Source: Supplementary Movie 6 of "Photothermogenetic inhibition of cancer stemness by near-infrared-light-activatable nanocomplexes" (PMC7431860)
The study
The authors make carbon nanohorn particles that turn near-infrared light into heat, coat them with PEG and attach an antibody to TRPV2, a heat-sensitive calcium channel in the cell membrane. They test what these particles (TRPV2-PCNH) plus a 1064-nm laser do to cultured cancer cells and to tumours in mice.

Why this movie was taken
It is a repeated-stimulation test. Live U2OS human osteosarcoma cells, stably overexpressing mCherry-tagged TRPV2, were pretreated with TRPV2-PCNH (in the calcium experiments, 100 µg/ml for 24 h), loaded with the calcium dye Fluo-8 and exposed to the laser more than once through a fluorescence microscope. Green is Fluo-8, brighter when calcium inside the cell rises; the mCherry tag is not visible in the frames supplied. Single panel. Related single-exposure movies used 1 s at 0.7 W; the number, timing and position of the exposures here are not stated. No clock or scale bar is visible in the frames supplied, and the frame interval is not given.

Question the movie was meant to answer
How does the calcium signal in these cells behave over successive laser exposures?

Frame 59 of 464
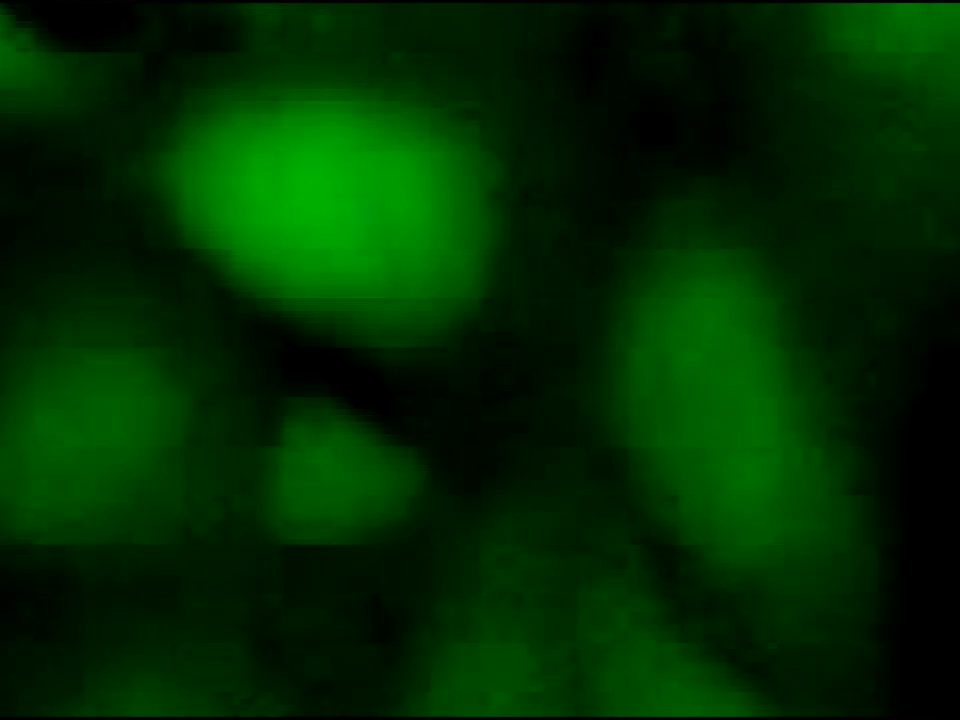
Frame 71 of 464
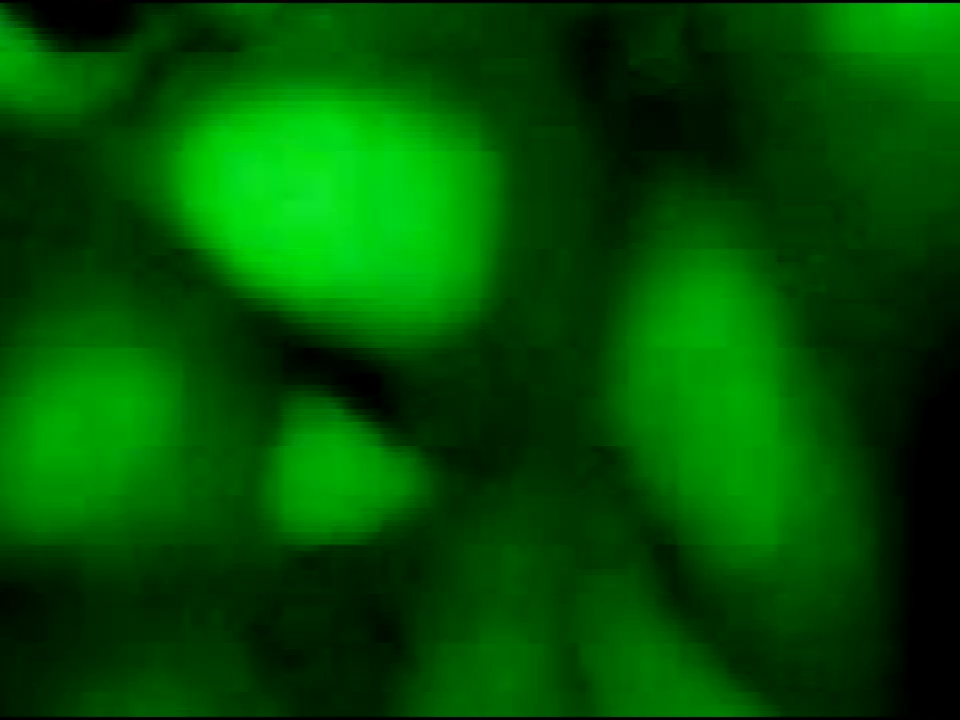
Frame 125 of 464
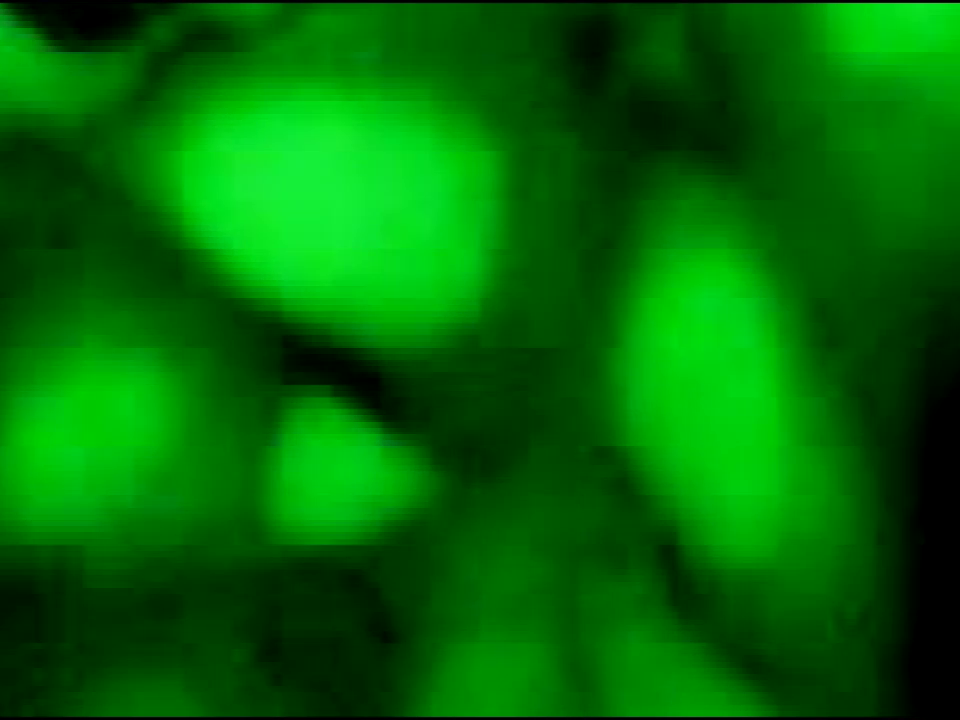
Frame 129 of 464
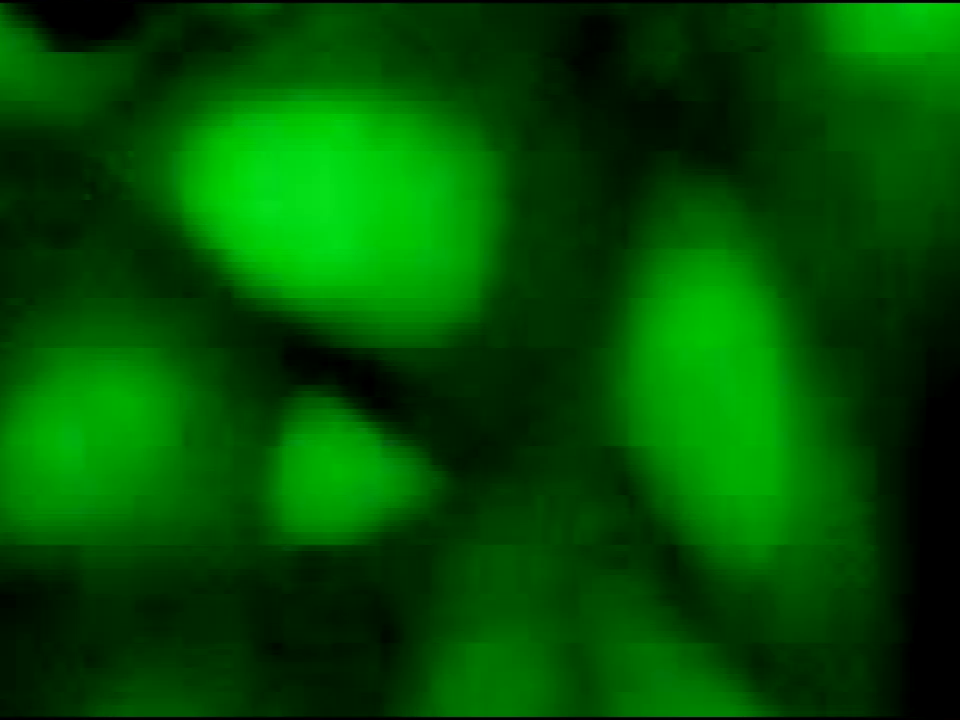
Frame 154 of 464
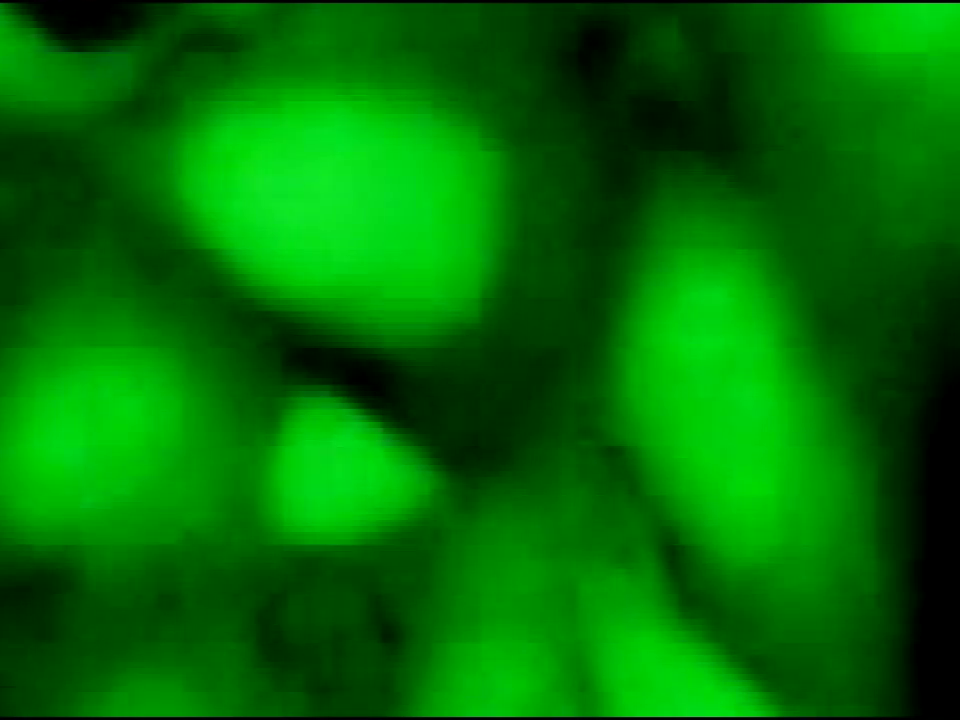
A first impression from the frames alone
The response latches: one exposure gives most of the calcium load, a second tops it up, and later ones add none. Seen: Fluo-8 rises strongly after the first shared dip, holds a plateau, gains unevenly at the second dim phase, and shows no lasting gain after the third to sixth. No repeated transient from rest appears. Known: TRPV2 can desensitise through calcium-dependent PIP2 loss, and heated rodent TRPV2 can become sensitised. Inference: the cells may be switched into a persistent leak state (channels that stay partly open, store-operated entry or a mild membrane leak), so that further heating has little left to do. Fluo-8 saturation could produce the same pattern.

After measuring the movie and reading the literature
Heated cells load calcium once and stay loaded
In this one movie, cells carrying heat-producing particles fill with calcium at the first one or two laser pulses and gain nothing lasting from the next four, while much of the blinking that looks like repeated responses is the dye signal falling while the laser is on.

The tests that would show a latched leak (calcium removal, a channel blocker, a low-affinity dye, minutes of recording) cannot be run on this movie, so that mechanism is untested. What can be checked is the pattern, in seven cell regions of one movie.

Cells loaded with heat-producing nanohorns were exposed six times to a 1064-nm laser while Fluo-8 reported calcium. All seven regions rose at exposure 1, five gained more than 5% at exposure 2, and none gained at exposures 3-6. Field brightness rests at 39, then plateaus run 105, 125, 119, 109, 101, 91. Lower cells gained most at exposure 2, up to 1.7-fold. Exceptions: the lower-right cell got only 39% of its rise from exposure 1, and one lower cell flashed at exposure 5.

The key is what the dim phases are. Non-responding controls dim 2-3% for about 25 frames and recover. In Movie 4 a silent neighbour dims while the target cell fills, and both step up together afterwards. Fig. 2d shows the same one-second dip and step. So the dim phase is the laser-on second. In Movie 6 calcium rises during exposures 1 and 2; exposures 3-6 show little beyond the plateau control.

Dimming at rest, before any calcium rise, is 16-19%, and at exposure 2 the early drop is 17-21% in loaded cells. But it grows to 22-34% by exposure 6, plus a slow sag. A fixed heat effect thus explains about half of the late swing. More heating, display nonlinearity or a real fall in calcium may supply the rest, so I do not claim the blinking is wholly thermal.

The paper plots this pattern in four of four views in Supplementary Fig. 4b, with no return to rest, yet calls it reversible and repeatable. Its later 'OFF' points match laser-on frames and its 'ON' points laser-off frames, unless ON means 'after stimulation'. Thermal quenching of calcium dyes is known; only the re-reading of this series is left as new.

Gaps of about two seconds are too short to test latching. In C6 cells about 45% of the excess is lost over 320 frames, so a permanent latch is not general. A nearly saturated dye is not excluded. The sensitisation argument concerns rodent TRPV2; this construct is human, called heat-insensitive in a preprint, so membrane injury or store release stay open.

Verdict: a sound observation, already plotted but described differently; mechanism unproven.

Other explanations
1. Reversible influx at each exposure (the paper's reading). For: large swings, deeper than the dip at rest. Against: timing equals laser-on dips in non-responders; 7 of 7 regions drop together within one frame; no net gain after exposure 2. 0.07. A partial real fall and recovery of calcium riding on the thermal dip (faster pumping while hot, burst on recooling): 0.35; not excluded, and it would explain the deeper late dips.

2. Dye or display saturation hides later rises. For: brightest pixels look compressed; cells that gained most at exposure 1 gained least at 2. Against display clipping: 732 mid-grey blocks behave alike. Near-saturated Fluo-8 is NOT excluded, because dye loss on top of saturation would also give a falling plateau. 0.35 as contributor.

3. Slow clearance only: 2 s is too short to clear calcium. For: Movie 5 decays over hundreds of frames. 0.5; not separable from a leak here.

4. Heat injury or store release rather than TRPV2 gating. For: Methods name a full-length HUMAN TRPV2 clone and a preprint calls human TRPV2 heat-insensitive; the top-left process shrinks, the top cell is 32% down by plateau 6, the Movie 4 process becomes beaded. Against: no response in Movies 2 and 3, though TRPV2 cells also take up more particles. 0.35; untested.

5. Focus shift. Movie 2 shows an edge shift in its dip; Movie 6 has no sideways step. Axial defocus not excluded.

6. Bleaching: plateau slopes of -0.04 to -0.12% per frame are too small for the 5-9% loss per cycle.

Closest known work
Nearest opened apart from the source: PMC9371657. Same: infrared heat pulses on fluo-4 cells; discusses fluo-4 thermal quenching, attributes a heat dip with quick recovery in another indicator (G-CEPIA1er) to quenching, and describes calcium bursts on recooling and heat-driven falls in calcium not explained by quenching. Differs: ryanodine-receptor cells, no particles. What is left as new is only the re-reading of this six-exposure series: loading in one or two exposures, with 'OFF' points taken in laser-on frames.

PMC7431860 (source, opened): same data, read as reversible.

PMC8938552 (opened): TRPV1-targeted gold particles, 1064 nm, claims calcium is 'precisely regulated' by 1-s on/off; its traces were not examined.

PMC11469046 (opened): photothermal release of stored calcium with Fluo-4, argued to be re-triggerable; capsules, store release.

PMC11875310 (opened, preprint): rodent TRPV2 shows use-dependent heat sensitisation with rundown; human TRPV2 heat-insensitive. The construct here is human.

PMC4833830: not in the open collection, not read.

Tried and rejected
Display clipping as the whole cause: rejected; mid-grey blocks show no later gain. Sideways drift or splicing: rejected; smooth, about 12 px, no step at dims. A fixed multiplicative dimming as the full account of the swings: rejected by slope-plus-offset fits and by dips growing from 16-19% to 22-34%. Continuous bleaching as the cause of the later decline: does not fit plateau slopes. Intracellular temperature: not estimated, display not linear. First drift script failed, rerun. Literature searches for a published re-reading found none; a limited search of open papers.

